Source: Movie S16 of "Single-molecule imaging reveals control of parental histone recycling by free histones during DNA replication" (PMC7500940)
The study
The authors replicate single DNA molecules in cell-free Xenopus laevis egg extracts, in a microfluidic chamber under a TIRF microscope, and follow fluorescent histones as replication forks reach them.

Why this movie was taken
It is one of several examples of individual fork-nucleosome encounters. A lambda DNA molecule (48.5 kbp), sparsely loaded with fluorescent nucleosomes, is stretched and tethered to the glass at both ends. It is licensed in one extract, then replicated in a second, nucleoplasmic extract. Yellow: dye-labelled histone (probably H4-E63C with Alexa Fluor 647, as in the neighbouring movies; the full legend was not available). Red: Fen1-KikGR, a fluorescent protein that decorates replicated DNA (the replication bubble). The DNA itself is not stained. There is one panel, with both colours merged. Frames were normally taken 1 min apart; no clock is printed. The scale bar is probably 2 µm, as in the related movies.

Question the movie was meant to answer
What happens to the labelled histones, and to the replication fork, when the fork reaches a nucleosome?

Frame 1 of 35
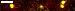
The system is a single lambda DNA molecule, held at both ends and carrying a few labelled nucleosomes, in which about 147 bp of DNA wrap a histone octamer. In the first extract, ORC, Cdc6 and Cdt1 load inactive MCM2-7 double hexamers, while the extract's own histones assemble further unlabelled nucleosomes, so the foci mark only some of the obstacles. The nucleoplasmic extract then supplies the kinase activity that turns some MCM2-7 into CMG helicases, and paired forks leave each origin. Fen1-KikGR gathers on the new duplex, probably largely through PCNA, so a bubble should appear as a lengthening tract whose tips approximate the forks. CMG must unwrap any nucleosome ahead of it. The labelled histones, probably H4, could then be passed to a daughter strand, pushed ahead or lost to the extract, or the fork could stall.

At this point the molecule appears unreplicated here: histone signal stands at separate sites with no continuous Fen1-KikGR tract between them, only weak, patchy background. There is a compact focus toward one end, a dimmer one several micrometres along, perhaps with fewer active dyes, and a close pair toward the other end. The pair is separated mostly across the DNA axis, so one member may be histone stuck to the glass or on slack DNA. Colocalization with a growing bubble will be the test, since the DNA is unstained.

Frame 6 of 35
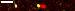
An origin has fired beside the middle nucleosome, and the first fork-histone encounter is being set up. Fen1-KikGR is faint next to that focus by frame 4, then builds into a tract of roughly 1 µm, blur included, by frame 6. The tract lies on one side with its edge against the histone, so the fork heading that way has probably just reached or nearly reached the nucleosome. The H4 signal remains compact, so it has not been lost, but stalling, pushing and transfer cannot yet be told apart.

The close pair disappears together between frames 2 and 3 with no Fen1-KikGR there, so this is not visible fork-driven eviction. Joint loss suggests a linked complex detaching rather than independent bleaching, and weakens my idea that one was separately stuck to glass.

The two remaining foci approach each other by about 1 µm, starting before the bubble appears. Chromatin compaction or redistributed DNA slack may contribute, so the middle focus's shift alone does not prove pushing.

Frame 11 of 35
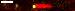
The leftward-facing fork, on the bubble side touching the histone, is advancing rather than stalled, and the labelled H4 probably slides ahead of it. The focus moves roughly 0.7 µm from its frame 6 position in small steps, while the adjoining Fen1-KikGR edge advances about as far. It stays compact and bright at the tip, with no distinct histone spot left inside the tract, so neither visible transfer to replicated DNA nor eviction has occurred. Probably CMG or the replisome drives the octamer along unreplicated DNA, though whether it stays wrapped is unresolved.

The opposite edge advances similarly, so the tract grows from about 1 to 2.7 µm, as expected for two active sister forks. The distal histone focus barely moves, arguing against drift of the whole molecule. Local DNA shortening between the foci could still mimic sliding.

That distal focus dims abruptly at frame 11, some 3 µm ahead of the fork; bleaching, partial histone loss or motion out of the TIRF field could explain it, but not fork contact.

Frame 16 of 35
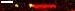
The leftward fork keeps advancing with the labelled histone at its tip, strengthening the case that H4 moves with the replisome. The focus shifts another 0.6 µm or so over five frames, and the Fen1-KikGR edge stays against it, leaving no persistent histone spot in the replicated tract. The opposite fork, with no visible histone, goes somewhat further, about 0.8 µm, so the cargo may slow its fork slightly but does not stop it. The tract reaches nearly 4 µm; at 1 min per frame, since frame 6 each tip has moved about 0.13-0.17 µm per min. That is roughly 400-500 bp per min if the DNA is almost fully extended, and more if it is slack, near the 0.5 kb per min quoted for Xenopus extracts (PMC11781033).

H4 may ride on an octamer pushed along parental DNA, or be held by the replisome itself; MCM2 is known to bind H3-H4 (PMC12839341). Compaction ahead could still contribute.

The distal histone shows no clear net shift, so the gap narrows mainly from the fork side. It brightens, nearly vanishes at frame 14, then returns by frame 16. My suggestion of bleaching or partial loss is therefore unlikely; dye blinking or motion through the TIRF field fits better.

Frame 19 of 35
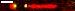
A second Fen1-KikGR patch appears in frame 18 just beyond the distal histone, on its far side from the first bubble, and touches that focus in frame 19. It probably marks another origin firing or a fork entering from that end, but its sudden appearance at nearly 1 µm also fits a protein aggregate landing on the DNA. Growth along the molecule would favour replication.

The first fork's histone moves about 0.8 µm further in three frames, more than half of it in the last step. It stays compact, but now separates from the dense Fen1-KikGR tract, with only weak signal between. This loosens the tight association I described earlier: Fen1 loading may lag behind a fast fork, or the octamer may have slid ahead of CMG. The distal histone shifts about 0.2 µm the same way in that last step, so DNA slack or retraction probably contributes. The opposite tract edge barely advances. Neither histone is lost or visibly left on replicated DNA.

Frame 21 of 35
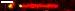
The Fen1-KikGR tract has closed the gap to the first histone, so the labelled H4 is again at the edge of the replicated DNA. Weak signal fills most of the gap in frame 20 and strengthens in frame 21, which favours my earlier idea that Fen1 loading lagged behind the fork over the octamer having slid far ahead.

The histone's apparent jump is mostly not pushing. Both H4 foci shift about 0.7 µm the same way in frame 20, with their spacing almost unchanged, and then only slightly more. The parental DNA carrying them probably moved as a unit, through slack redistribution or compaction beyond the distal focus, perhaps stretching the fork-side tract as well. The opposite edge advances only about 0.2 µm.

The second Fen1-KikGR patch is no longer a separate tract. Some signal overlaps the distal histone in frame 21, but the lack of growth weakens the case for a new origin. Neither histone is lost or visibly left within the bubble.

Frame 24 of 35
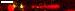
The system changes abruptly at frame 24, after two quieter frames in which the fork stays next to its histone. Through frame 23 the H4 focus edges forward by less than 0.2 µm with Fen1-KikGR adjoining it, and the opposite fork gains perhaps 0.2 µm. In frame 24, about 1.5 µm of the tract behind the histone falls close to background and the next 2.5 µm or so dims to about half, while the far end of the bubble stays bright. Replicated DNA cannot revert that fast, so Fen1 probably dissociated, or this stretch moved out of the TIRF field.

Both histones also recoil toward the bubble, by roughly 0.3 µm and 0.7 µm, consistent with a tension change; the opposite tract edge stays put, so the whole molecule did not drift. At the same time a large Fen1-KikGR mass appears beyond the distal histone, spreading off the DNA axis. That is too sudden for fork synthesis alone; an aggregate or collapsed replicated DNA fits better, although a weaker signal there in frame 23 leaves an incoming fork possible.

Both H4 foci survive, so losing Fen1 did not mean losing histones. A faint pale spot within the thinned tract is too brief to call transfer.

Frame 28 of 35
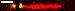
The replication bubble recovers its Fen1-KikGR, so the loss at frame 24 was reversible and the replicated DNA beneath was probably intact. Signal returns along the thinned stretch from frame 25 and is strong by frames 27-28, although another stretch, nearer the opposite end, thins in frame 26 and refills by frame 27. This fits Fen1 unbinding and rebinding, or DNA moving in and out of the TIRF field.

The large mass beyond the distal histone is gone by frame 25, so that off-axis part was probably a passing aggregate. A smaller Fen1-KikGR signal returns in frames 27-28, now on the DNA axis and against the same histone, as in frames 19 and 21-23. Because the main bubble also loses and regains its signal, this intermittent patch could be a second replicated tract facing the first, or Fen1 held by chromatin there; it does not grow.

The leftward fork now seems to make little headway. Fen1-KikGR reaches its histone in frame 26, but otherwise only weak signal bridges the last 0.5-1 µm. The H4 focus shifts about 0.2 µm, then fluctuates, roughly 1.1-1.3 µm from the distal histone. The opposite edge gains perhaps 0.3 µm, less than half its pace before frame 16, so both forks have slowed, though DNA tension could hide progress.

The distal histone nearly disappears at frame 27 and returns, again suggesting blinking or axial motion. The pale spot inside the tract fades by frame 27, giving no support for lasting histone transfer.

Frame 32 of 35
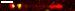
Much of the replication bubble loses its Fen1-KikGR again, but neither labelled histone leaves with it. The tract thins and partly recovers in frames 29-31. In frame 32 the signal falls close to background over nearly 5 µm behind the first histone, leaving about 2 µm at the opposite end. A DNA break could do this, but both H4 foci and the surviving end hold position instead of recoiling toward their tethers. Fen1 release or DNA leaving the TIRF field, as I proposed for frame 24, fits better. A similar one-frame loss occurs in this study's example of histone sliding, so it is not peculiar to this molecule.

The emptied stretch shows no bright H4 spot, only a faint off-axis patch. That is a useful control if only Fen1 left, but DNA outside the TIRF field would hide its histones too. Stronger evidence comes from frames 29-31, where the tract is lit and H4 signal inside it stays far below that of either focus, so visible histone transfer remains unsupported.

The leftward fork now looks nearly static, with both H4 foci moving only 0.15-0.2 µm together. The opposite edge fluctuates but ends about 0.2 µm further out, a slow creep. The first histone dims at frame 30 and recovers, so it was not lost. Fen1-KikGR beyond the distal histone still comes and goes at the same place without growing, which leaves a short second replicated tract possible.

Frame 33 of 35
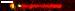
The replication bubble regains its Fen1-KikGR in a single frame, which argues strongly against the DNA break I kept open at frame 32. Signal again runs continuously for about 6.5 µm, from the surviving opposite end to the first histone. Refilling nearly 5 µm by synthesis would mean copying well over 10 kbp in about a minute, far beyond the fork rate seen earlier, so this DNA was already replicated. Either Fen1 rebound from the extract or the stretch swung back into the TIRF field; the frames cannot separate these.

The recovered tract now adjoins the first H4 focus, so the weak gap of frames 26-28 probably reflected patchy Fen1 occupancy more than a histone far ahead of the fork. That focus and the opposite edge barely move, giving no clear sign of new fork progress. The distal histone shifts outward by perhaps 0.15 µm, within its usual fluctuation, and Fen1-KikGR beyond it fades again. No distinct H4 spot appears within the bubble.

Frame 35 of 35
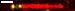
The replication bubble ends the movie intact, with the labelled H4 still at its leftward edge. Fen1-KikGR strengthens along the middle of the tract in frame 34, while its signal next to the first histone weakens and then returns in frame 35, now with the opposite end dimmer. This shifting brightness again points to changing Fen1 occupancy or DNA height rather than synthesis.

The opposite edge gains about 0.3 µm in frame 34 and holds, so that fork may still be creeping forward, though DNA slack could do the same. The first histone stays within 0.1 µm, so its fork shows no clear progress. The distal histone moves about 0.2 µm toward it, partly reversing in frame 35, and faint histone signal between them is too weak to call transfer. A spot beside the tract in frame 35 lies off the DNA axis.

Overall, H4 was neither evicted nor visibly left on replicated DNA; the early advance best supports movement with the fork, with later displacement partly due to DNA slack.

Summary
In this system, MCM2-7 loaded in the first extract becomes CMG helicase in the second, and paired forks leave an origin while Fen1-KikGR binds the new duplex. At about 1 min per frame, an origin fires beside the middle nucleosome by frame 4 (3 min). By frame 6 (5 min) the leftward fork has reached or nearly reached the labelled histone, probably H4. Through frame 16 (15 min) H4 moves 1.3 µm or so at the advancing tip, about 0.13 µm per min, while the histone-free sister fork goes slightly faster, about 0.17 µm per min. The spacing between the two remaining H4 foci falls from about 4.9 µm at frame 1 to 2.4 µm, although roughly 1 µm of this was lost by frame 6, starting before the bubble appeared. At frame 20 (19 min) both foci shift together, so DNA slack contributes. The leftward fork then makes little clear progress, and the opposite fork also slows, to about 0.06 µm per min. From frame 18, Fen1-KikGR comes and goes beyond the distal histone. It vanishes from long stretches of the bubble at frames 24 and 32 (23 and 31 min) but returns. The final tract is about 7 µm, with H4 still at its edge.

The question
The movie answers the question partly. The labelled histone stays with the advancing fork, neither lost nor visibly transferred to replicated DNA. Frames 6-16 show this best: H4 remains compact at the Fen1-KikGR edge as the tract lengthens. No bright H4 spot persists inside the lit tract, whereas the study's own transfer example keeps a bright one there. The emptied tract at frame 32 adds little, because DNA outside the TIRF field would hide its histones too. A review of this assay reports eviction as the most common fate of labelled H3 or H4, with sliding, transfer and stalling also seen (PMC8056035), so this molecule shows one of the less common outcomes. The fork does not stall on contact, but gains little after about frame 21, so late slowing or stalling is possible. Sliding of an octamer ahead of CMG is my preferred reading, but histone carried by the replisome would look the same. DNA slack, patchy Fen1 and unstained DNA limit certainty, and only one encounter is followed.

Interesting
Fen1-KikGR leaves and refills several micrometres of replicated DNA within one to a few minutes (frames 24-28, 32-33), and similar losses occur in other movies of the study. This could mean collective Fen1 exchange, perhaps through PCNA, or DNA leaving the TIRF field. I am confident the signal loss is reversible, but not of its cause. Co-imaging labelled PCNA and a DNA stain, while varying TIRF depth, would separate these.

Both forks slow: the leftward one nearly stops as the H4 foci come within about 0.9-1.7 µm, and the opposite one falls to roughly a third of its early rate. A cause shared by the whole molecule, such as tension or torsion, could explain both; accumulated unlabelled nucleosomes, or a second replicated tract marked by the Fen1-KikGR beyond the distal histone, could add to the leftward block. My confidence is low, because slack can hide progress and that patch never grows. Varying nucleosome density, adding topoisomerase and marking fixed DNA sites would test this.

Two neighbouring histone foci vanish together between frames 2 and 3, without visible replication. A linked chromatin complex may have detached, or extract factors removed both. Confidence is moderate for joint loss, low for mechanism. Blocking origin licensing with geminin, and labelling DNA and H2A-H2B too, would help.

